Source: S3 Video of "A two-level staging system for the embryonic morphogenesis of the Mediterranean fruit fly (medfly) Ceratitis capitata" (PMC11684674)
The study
The authors film living medfly embryos with light sheet fluorescence microscopy and use the recordings to describe embryonic development and divide it into stages, partly adapted from Drosophila.

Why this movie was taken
Most of their recordings show whole embryos; this one (dataset DS0009) covers the head for a shorter period in more detail. The embryo is from a homozygous transgenic line (TREhs43-hid Ala5 _F1m2) that expresses nuclear-localized EGFP in all cells under the Drosophila polyubiquitin promoter, so the signal comes from nuclei; there is no membrane label. Single panel: a greyscale 3D volume rendering (Arivis) of the head, seen from a ventrolateral perspective, in a box with X, Y and Z axes in µm (X and Y labelled to 180, Z to 240). The narrow end at the top is presumably anterior, but this is not labelled. The movie runs from stage 13 to stage 16. One frame every 30 min, clock 00:00 to 25:00 h (movie time, not embryo age).

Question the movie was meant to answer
How do the shape and surface of the head change over this period, which parts move, in which directions, and when?

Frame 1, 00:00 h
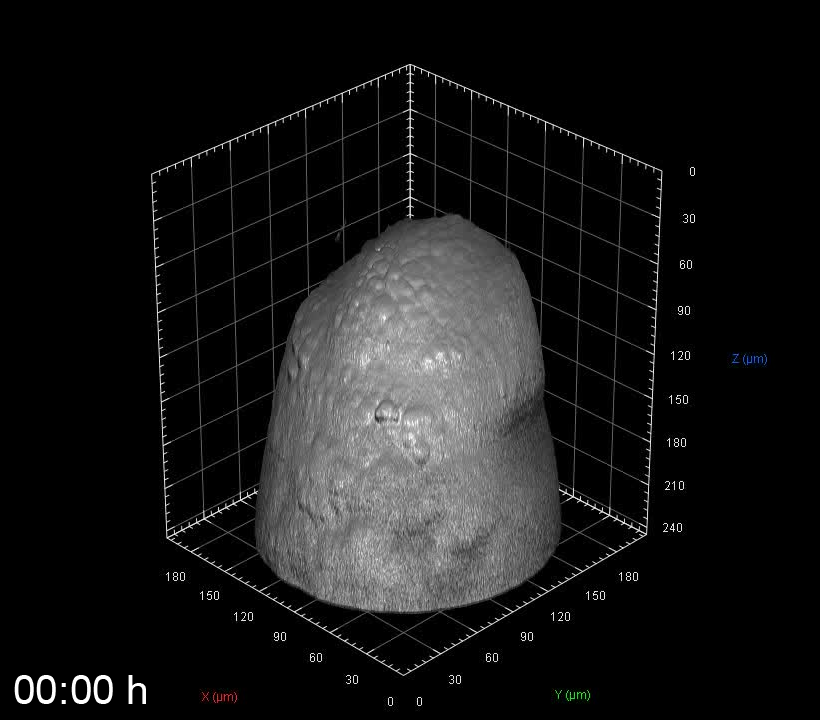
The developing medfly head is an epithelial sheet wrapped around brain, muscle precursors and foregut, and built from the clypeolabrum and paired procephalic lobes at the front and the mandibular, maxillary and labial segments behind them. In medfly, stage 13 begins when the germ band finishes retracting (PMC9200851). In Drosophila, the gnathal lobes then shift forward and toward the ventral midline, the mouth region sinks inward, and the dorsal ridge and the epidermis behind it slide anteriorly over the head (PMC5359570). This head involution depends on cell shape change, rearrangement and apoptosis, and leaves the maggot's head largely inside its body. The movie tests when and in which direction the corresponding parts move in medfly. Because EGFP marks nuclei, the rendered surface follows the outermost nuclei rather than cell borders.

At the start, the head is still external: a blunt, nearly continuous dome with no obvious deep opening on the visible side. Closely packed bumps near its presumed anterior tip are probably individual nuclei or small cell groups in the surface epithelium. A shallow, shadowed indentation on one flank may be a segmental or lobe boundary. A few rounded bodies stand out mid-surface, possibly extruded or dying cells or haemocytes, though nuclear label alone cannot decide. Movement cannot be judged yet, and the smooth relief may partly reflect the rendering.

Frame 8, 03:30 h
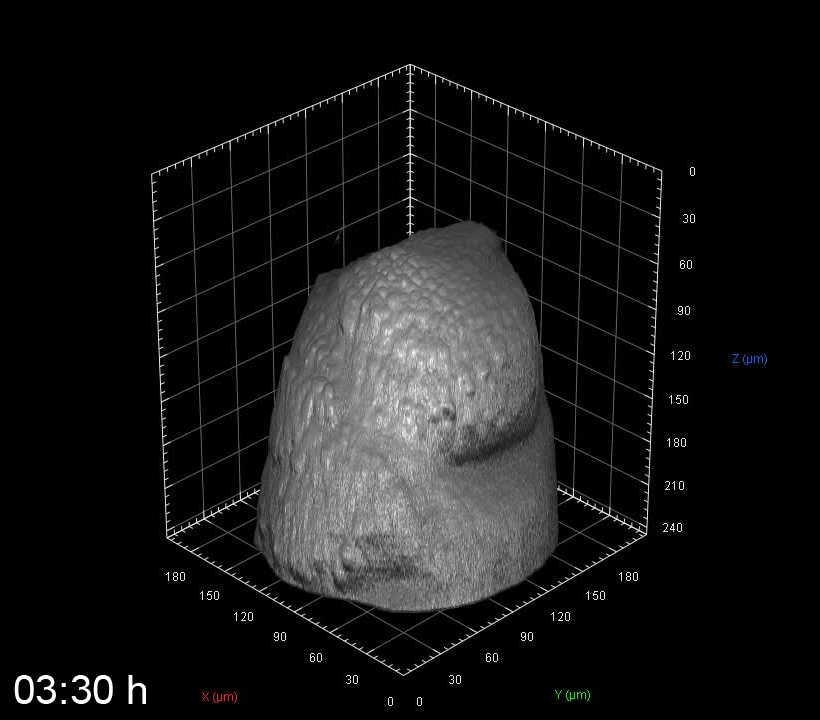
The head epithelium is folding at a boundary between neighbouring regions, replacing the continuous dome with separate lobes. The shallow flank indentation was therefore an early fold: it is clearly deeper by 02:00, extends around toward the facing surface, and by 03:00 has a sharp lip. Tissue anterior to it now overhangs the smoother surface behind, with the lip's inner end slightly farther posterior. Cell shortening or apical constriction in the groove could produce this, as could forward or backward sliding of one sheet against the other, but nuclei alone cannot separate these. The fold is probably the ventral, mouth-side notch behind the clypeolabrum and the front of the head: in a whole-embryo recording from the same study, seen from the side, that notch is the first to appear, before the dorsal groove.

A shallow longitudinal furrow also sets off the opposite flank, and a hollow deepens near the posterior end around 03:00. The anterior tip has become narrower but remains external, so involution is not yet evident. The conspicuous rounded bodies are gone by 01:00, which fits migrating haemocytes or cleared dying cells better than fixed epithelial structures.

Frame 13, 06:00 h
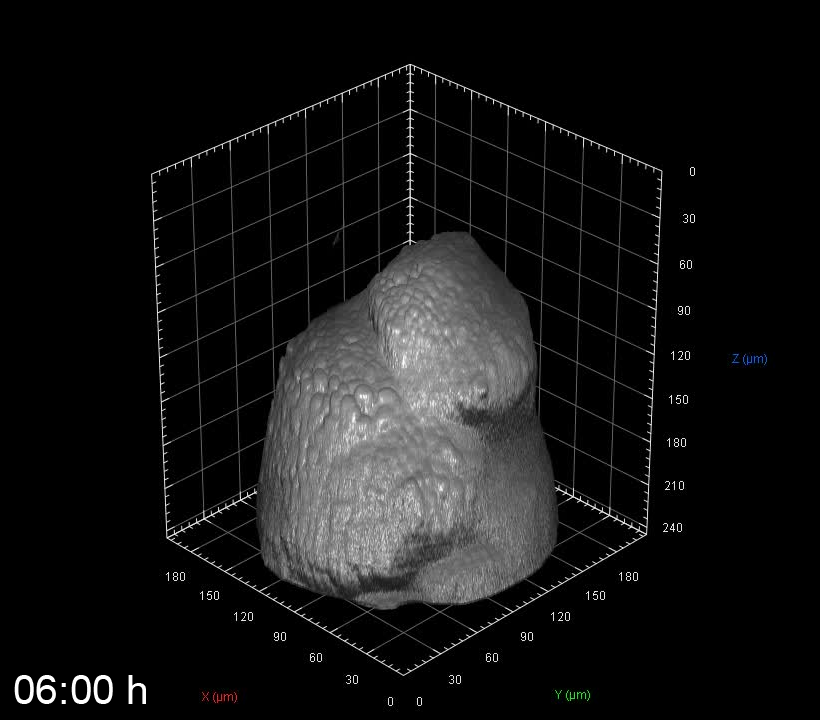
The head is separating into an anterior lobe and a flank lobe behind it, as the epithelium folds along two boundaries that now nearly meet. The shallow furrow on the opposite flank sharpens from 04:30 and is a steep cleft by 05:00, with the anterior lobe standing above its neighbour. Most of that step arises because the flank lobe's shoulder sinks back by very roughly 20-25 µm, while the tip lowers by only about 8 µm. Meanwhile the overhanging lip retreats anteriorly, very roughly 20-30 µm. Pits just ahead of it open into a second short groove at 04:30, which appears to join the main fold by about 05:30, so the edge partly reforms rather than simply sliding.

The flank tissue bulges, and the posterior hollow widens into a notch that undercuts it. Whole-embryo side views from the same study show the same pattern, a clypeolabrum cut off by a ventral notch and then a dorsal groove. The anterior lobe is therefore probably the clypeolabrum and the flank lobe behind the cleft the procephalic side of the head, though no marker identifies them. Cell shape change or rearrangement could drive the separation. Rounded bodies persist near the junction, possibly haemocytes or dying cells. The tip remains external, so the lobes are reshaping before any visible internalization.

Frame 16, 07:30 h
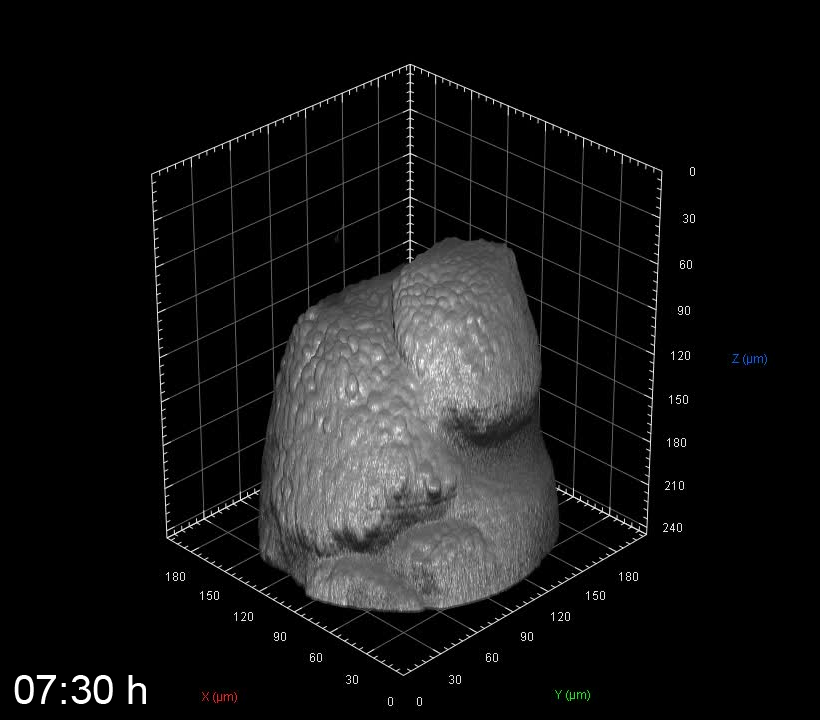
Tissue behind the head is now moving forward, so the flank lobe and the segments following it are closing on an anterior lobe that does not advance. The flank lobe's undercut posterior edge shifts anteriorly by very roughly 20-25 µm and its shoulder by only about 10 µm, so the lobe also shortens along the head. The anterior lip stays nearly level and the tip becomes blunter and within about 3 µm of its earlier height. This difference argues against drift of the whole head. The upper cleft also shifts sideways, so some rotation or lateral displacement may contribute.

The posterior notch now reads as a boundary between lobes: one mound behind it becomes better defined, and a second enters from beyond the imaged volume at 06:30 and continues forward. Both are probably gnathal lobes, perhaps maxillary and labial, which fits the large flank lobe ahead of them being procephalic. Cell rearrangement or pulling by neighbouring tissue could drive the advance. New rounded bodies at the flank lobe's rim by 07:30 may be haemocytes or dying cells.

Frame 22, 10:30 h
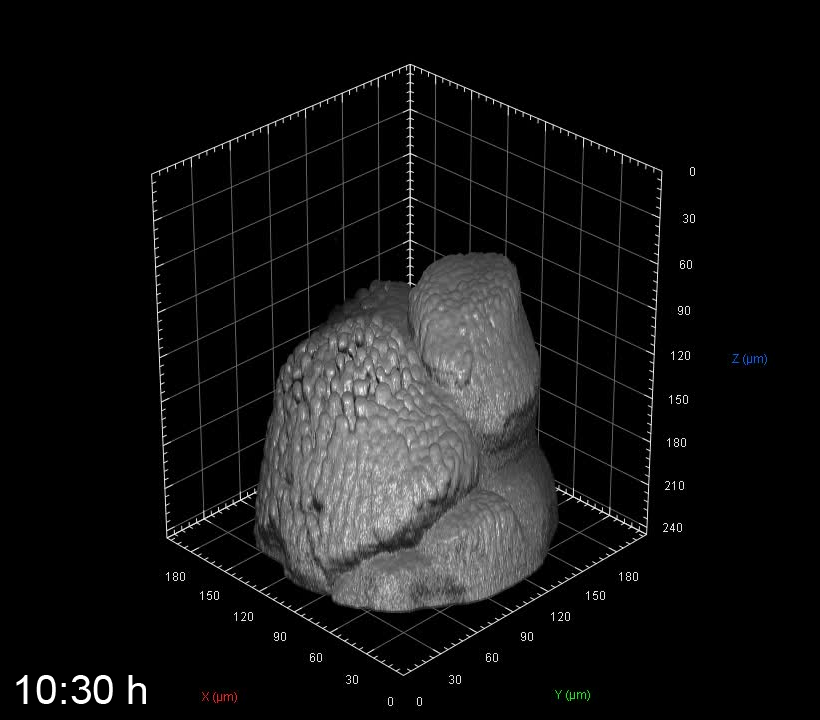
The head lobes are crowding together around the mouth-facing side in two phases. Until about 09:00 the anterior lobe draws back, its tip and posterior lip both moving posteriorly by very roughly 20 µm. Then the lip returns forward and the tip recovers about half that distance. A contraction that relaxes could do this, but so could tilting of the lobe within a moving embryo: two whole-embryo recordings from the same study show a tip retreat of only about 4 µm at comparable head shapes. From 09:00 the mound behind the flank lobe also advances by very roughly 20 µm and enlarges, while the flank lobe's inner corner spreads across the groove toward the anterior lobe's base. The flank lobe's shoulder slopes back instead, so uniform drift cannot explain all this. It fits gnathal tissue, probably, gathering toward the mouth, as in Drosophila head involution, but the tip is still external.

On the anterior flank lobe, nuclei stand out individually, with gaps between them by 09:30. The epithelium may be thinning or stretching, or losing cells by extrusion; nuclear label cannot decide, and surface thresholding may exaggerate the gaps. A rounded swelling on the anterior lobe persists from 09:30, possibly a haemocyte or a sensory-organ rudiment.

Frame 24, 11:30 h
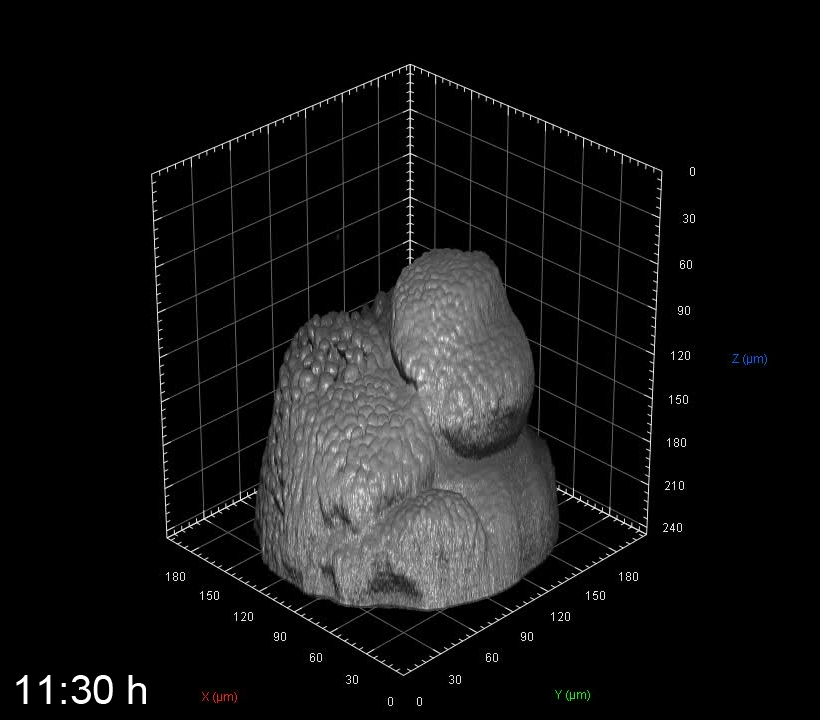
The head is probably rolling about its long axis while its lobes keep reshaping. The anterior lobe, the inner edge of the flank lobe and the mound behind it all shift sideways in the same direction, the inner edge by very roughly 30 µm, opening a broad smooth floor between them. Shared sideways motion suggests whole-body turning more than separate migration. Since the flank lobe's inner edge now withdraws from the anterior lobe's base, its earlier spread may have been partly roll rather than tissue advance.

Rolling alone does not easily explain two changes. The anterior lobe becomes fuller, its posterior lip overhanging farther back while its tip holds level. The flank lobe's long posterior fold shortens, its lateral part smoothing into the tissue behind, leaving a compact, closely nucleated lobe beside sparser nuclei. Local unfolding or fusion of neighbouring lobes, probably gnathal, could do this. Farther back, a pit deepens from 11:00, possibly another segmental furrow. The tip remains external.

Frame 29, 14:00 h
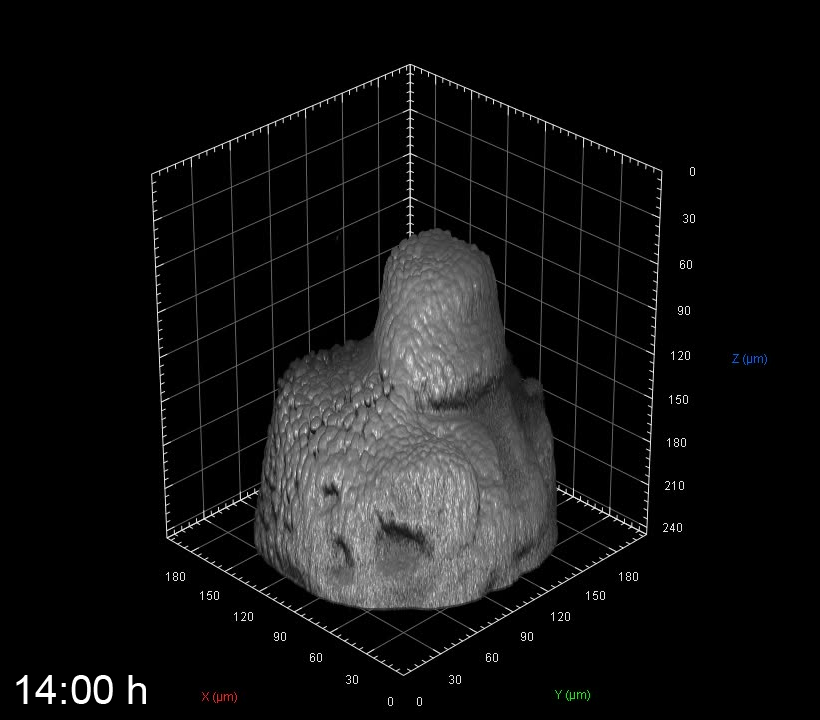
The head's parts are now shearing past one another along its long axis. The flank lobe's anterior shoulder sinks back by very roughly 25-30 µm, while the mound behind it and the pit behind that mound advance by a similar distance. Opposite motion rules out simple drift, and the small sideways shifts suggest the earlier roll has largely stopped. This fits procephalic tissue drawing back, perhaps with the underlying brain, while probable gnathal tissue moves toward the mouth.

The flank lobe loses its separate outline from about 12:30: its inner edge flattens, and by 14:00 its surface runs almost continuously into the mound. Its posterior fold survives only as a small pit. The pits could be remnants of segmental furrows or invagination openings. Gaps between nuclei extend toward this junction, consistent with stretching or rearrangement.

The anterior lobe, probably clypeolabral, projects very roughly 10-15 µm farther forward, but its lip advances about twice as far, so the lobe shortens and its overhang shrinks. The tip is exposed more, not internalized.

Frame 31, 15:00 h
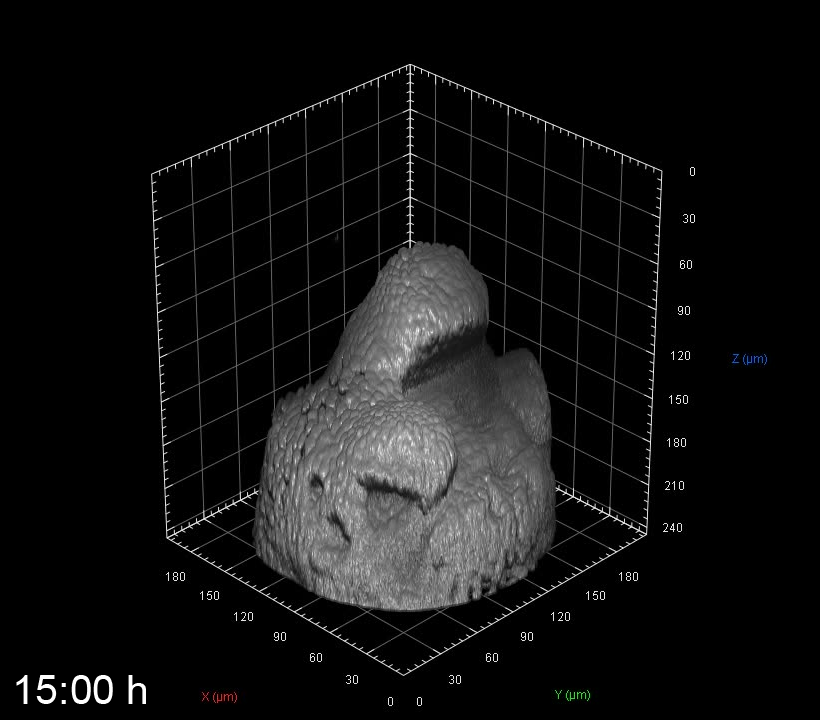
The anterior lobe, probably clypeolabral, is turning on its base while the paired lobes around the mouth gather forward. Until 14:00 it stood upright, cut off from the flank by a cleft; by 15:00 its outline runs continuously into the flank on that side, while its opposite, mouth-facing edge overhangs a deep recess. Whole-embryo side views from the same study show the same change as the clypeolabrum loses its dorsal groove and opens a ventral overhang. The medfly staging scheme uses its turn from an anterodorsal to an anteroventral orientation to mark the start of stage 14 (PMC9200851), so this interval probably contains that transition. The overhanging lip does not simply slide: a faint crease forms higher up at 14:30, and by 15:00 the lip lies near that level. Infolding toward the stomodeum could contribute, though the rendering may have bridged a narrow gap earlier. The tip drops only about 5-10 µm and remains external.

The facing mound and its undercut posterior edge advance by very roughly 25 µm, and the mound becomes a rounded bulge with a sharp inner margin. A similar lobe rises on the far side of the midline floor, probably its bilateral partner, which strengthens the gnathal reading of both. The flank shoulder still sinks back, so the shear continues.

Midline tissue coming into view suggests renewed roll, so turning of the whole embryo had not stopped for good. Behind the lobes the ventral surface wrinkles, possibly from compression as tissue crowds forward.

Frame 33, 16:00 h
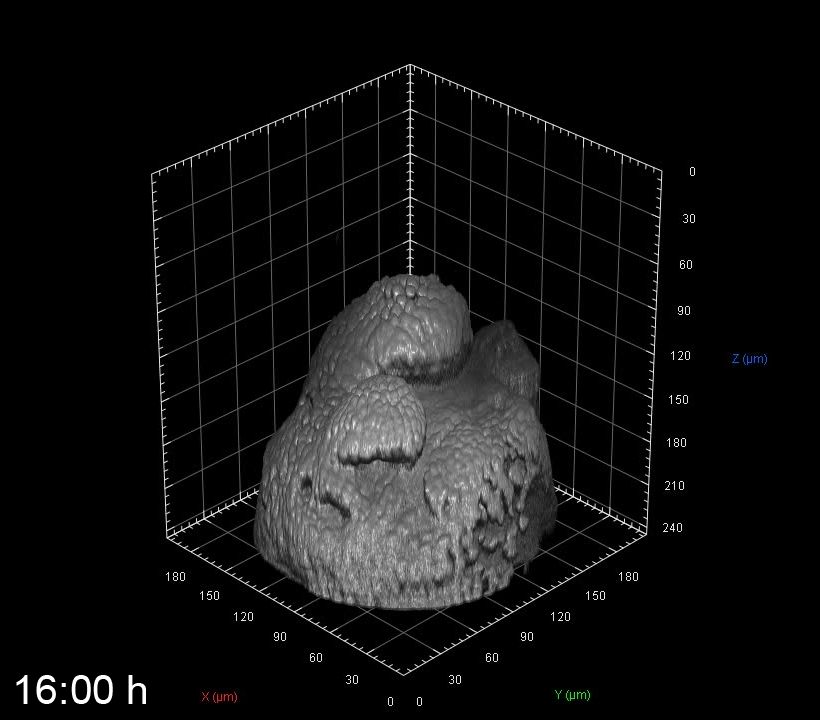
The anterior lobe, probably clypeolabral, is now pulling back while the gnathal lobes on both sides of the midline close in on it. Its tip drops by very roughly 20 µm, slightly faster after 15:30, as both lobes advance by a similar distance. Opposite motion again argues against drift. This is the convergence expected as head involution begins, but an earlier retreat of similar size had been fully made up by 14:00, and the lobe is still external.

The anterior lobe shortens and broadens, and the far end of its lip comes down until the edge is almost level and the recess nearly shut. The wide recess at 15:00 was therefore transient. Sideways shifts shared by all three lobes suggest the roll continues and accounts for part of this.

Behind them, a densely nucleated ventral patch gains a sharp margin, possibly labial tissue. Beside it, the wrinkles give way to deep gaps, which fit stretching or cell loss better than simple compression, though sparse signal there could also break up the surface.

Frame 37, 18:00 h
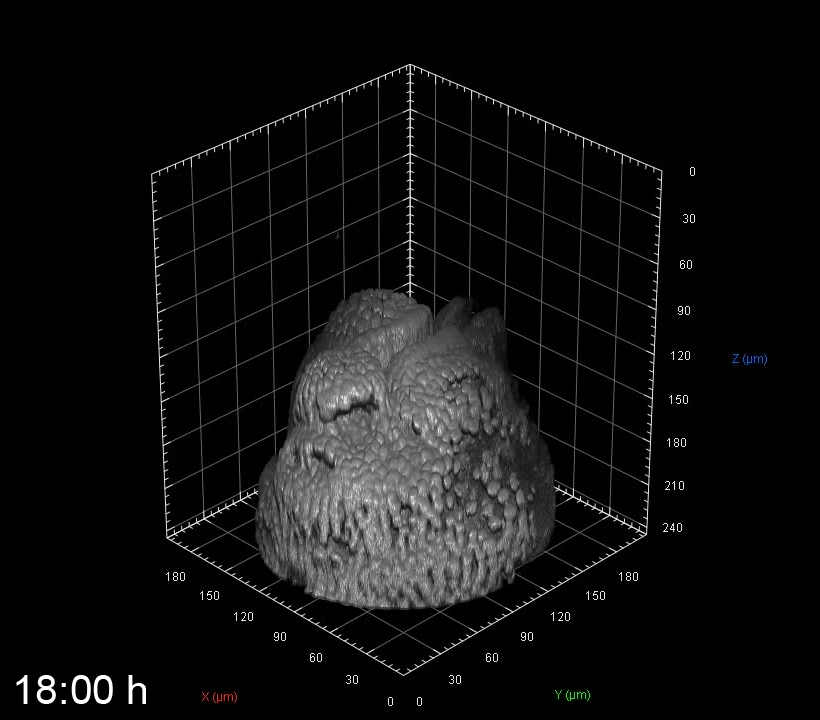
The tissue around the mouth is closing in: the densely nucleated ventral patch, probably labial, moves forward by very roughly 40-50 µm and covers most of the smooth midline floor. By 17:30 only a narrow groove separates it from the facing gnathal mound, and it hides the anterior lobe's inner lip. In Drosophila the labial lobes move forward to form the mouth floor, so this fits, though the continuing sideways shift shared by the lobes means roll exaggerates the closure.

The mound's posterior edge advances about twice as far as its front, so it shortens while the pit behind follows forward. The anterior lobe retreats only about 10 µm, more slowly than before, and is partly hidden rather than clearly internalized. The far lobe splits into two peaks from 16:30, perhaps separate gnathal lobes.

Behind the patch, gaps expose rounded bodies, possibly haemocytes or deeper cells beneath a sparse epithelium. Gaps also spread across the posterior surface from 17:00, consistent with stretching as tissue is drawn forward, or with thresholding of weak signal.

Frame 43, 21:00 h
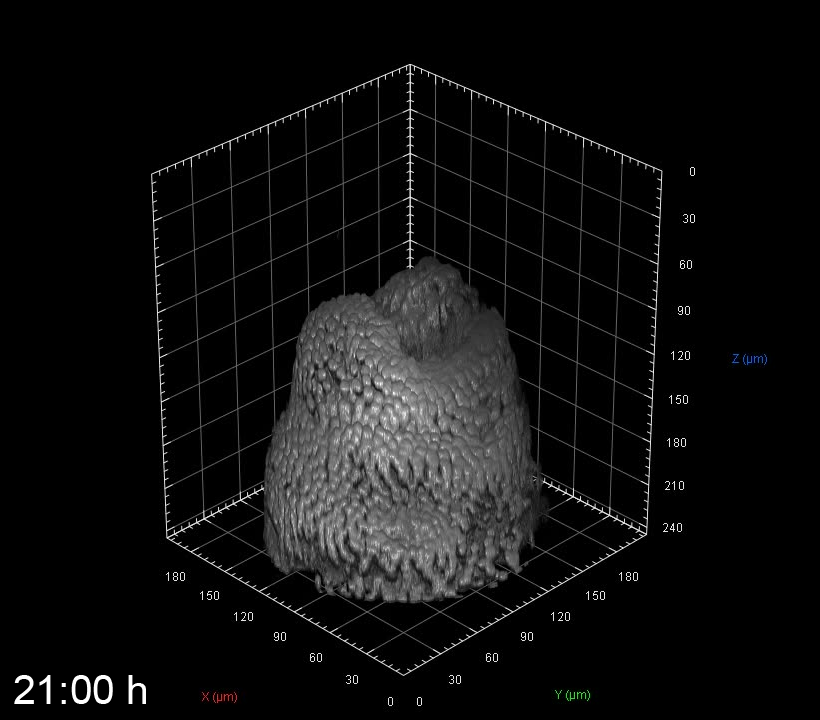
Head involution now becomes visible: the epithelium behind the mouthparts advances as a sheet and becomes the rim of an opening into which the former front of the head disappears. The anterior lobe drops behind the advancing gnathal tissue by about 19:00-19:30. The facing mound and probable labial patch reach the front as shrinking bumps, then vanish between 20:00 and 20:30, leaving a smooth-walled hollow by 21:00. With little sideways shift, roll cannot explain this. Sinking inward, being overgrown and cell loss may all contribute, but surface nuclei cannot show where the lobes go.

The mound's pit closes as it is carried forward, and continuous epithelium replaces the sparse ventral area with its rounded bodies. A band of gaps travels forward by very roughly 70-80 µm after 18:30, so thresholding alone, which I considered earlier, is unlikely. Its tissue is probably thoracic.

Beyond the hollow a dome rises from 20:00. It is probably the opposite shoulder of the same advancing epithelium: whole-embryo recordings from the same study show the central lobe vanish within about an hour and leave two shoulders flanking a midline notch, both ventrally and dorsally. In Drosophila, the two sides of the dorsal ridge likewise fuse at the midline and slide over the head (PMC5359570).

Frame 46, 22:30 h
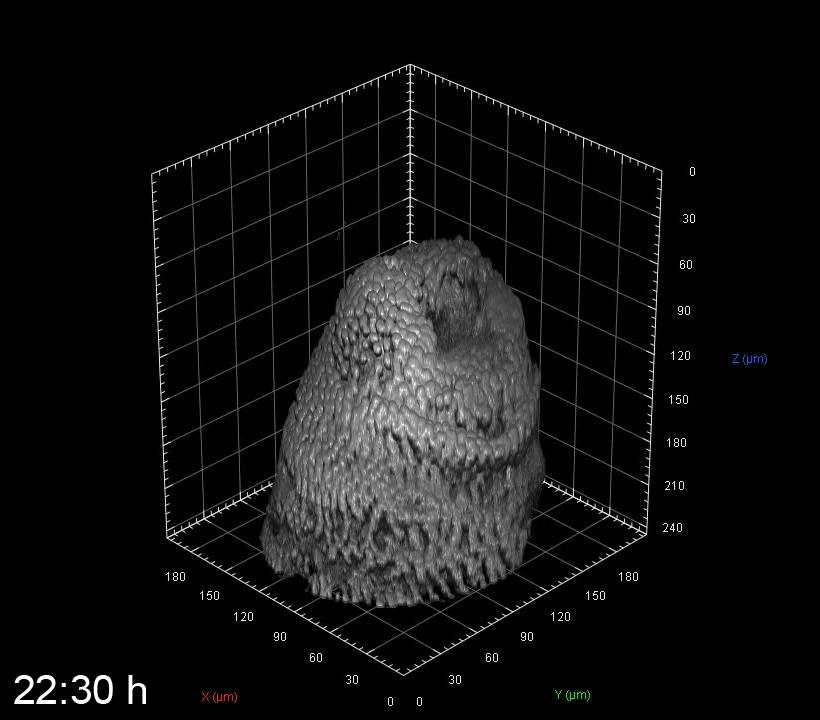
The epidermis is drawing forward as a hood around the mouth opening, carrying head involution further. The flank shoulder advances by very roughly 20 µm and the dome by about 10-15 µm, while the ventral rim barely moves. The cleft between shoulder and dome has nearly gone by 22:00, and the opening narrows into a pocket. Whole-embryo recordings show two shoulders joining across a midline notch in the same way, so this is probably the two sides of the dorsal fold meeting, although a small pit in the inner wall at 22:30 remains unexplained. The front also changes from blunt to tapered, probably as cells rearrange or stretch. It shifts sideways while the base hardly does, so bending or twisting may exaggerate the narrowing.

Behind the ventral rim, a faint crease at 21:30 becomes a raised transverse ridge by 22:00, with grooves on both sides. This is probably a segmental boundary near the front of the thorax, though buckling of advancing epithelium could also produce it. On the flank, the patch of separated nuclei travels forward intact, so it is a tissue feature rather than a fixed rendering gap.

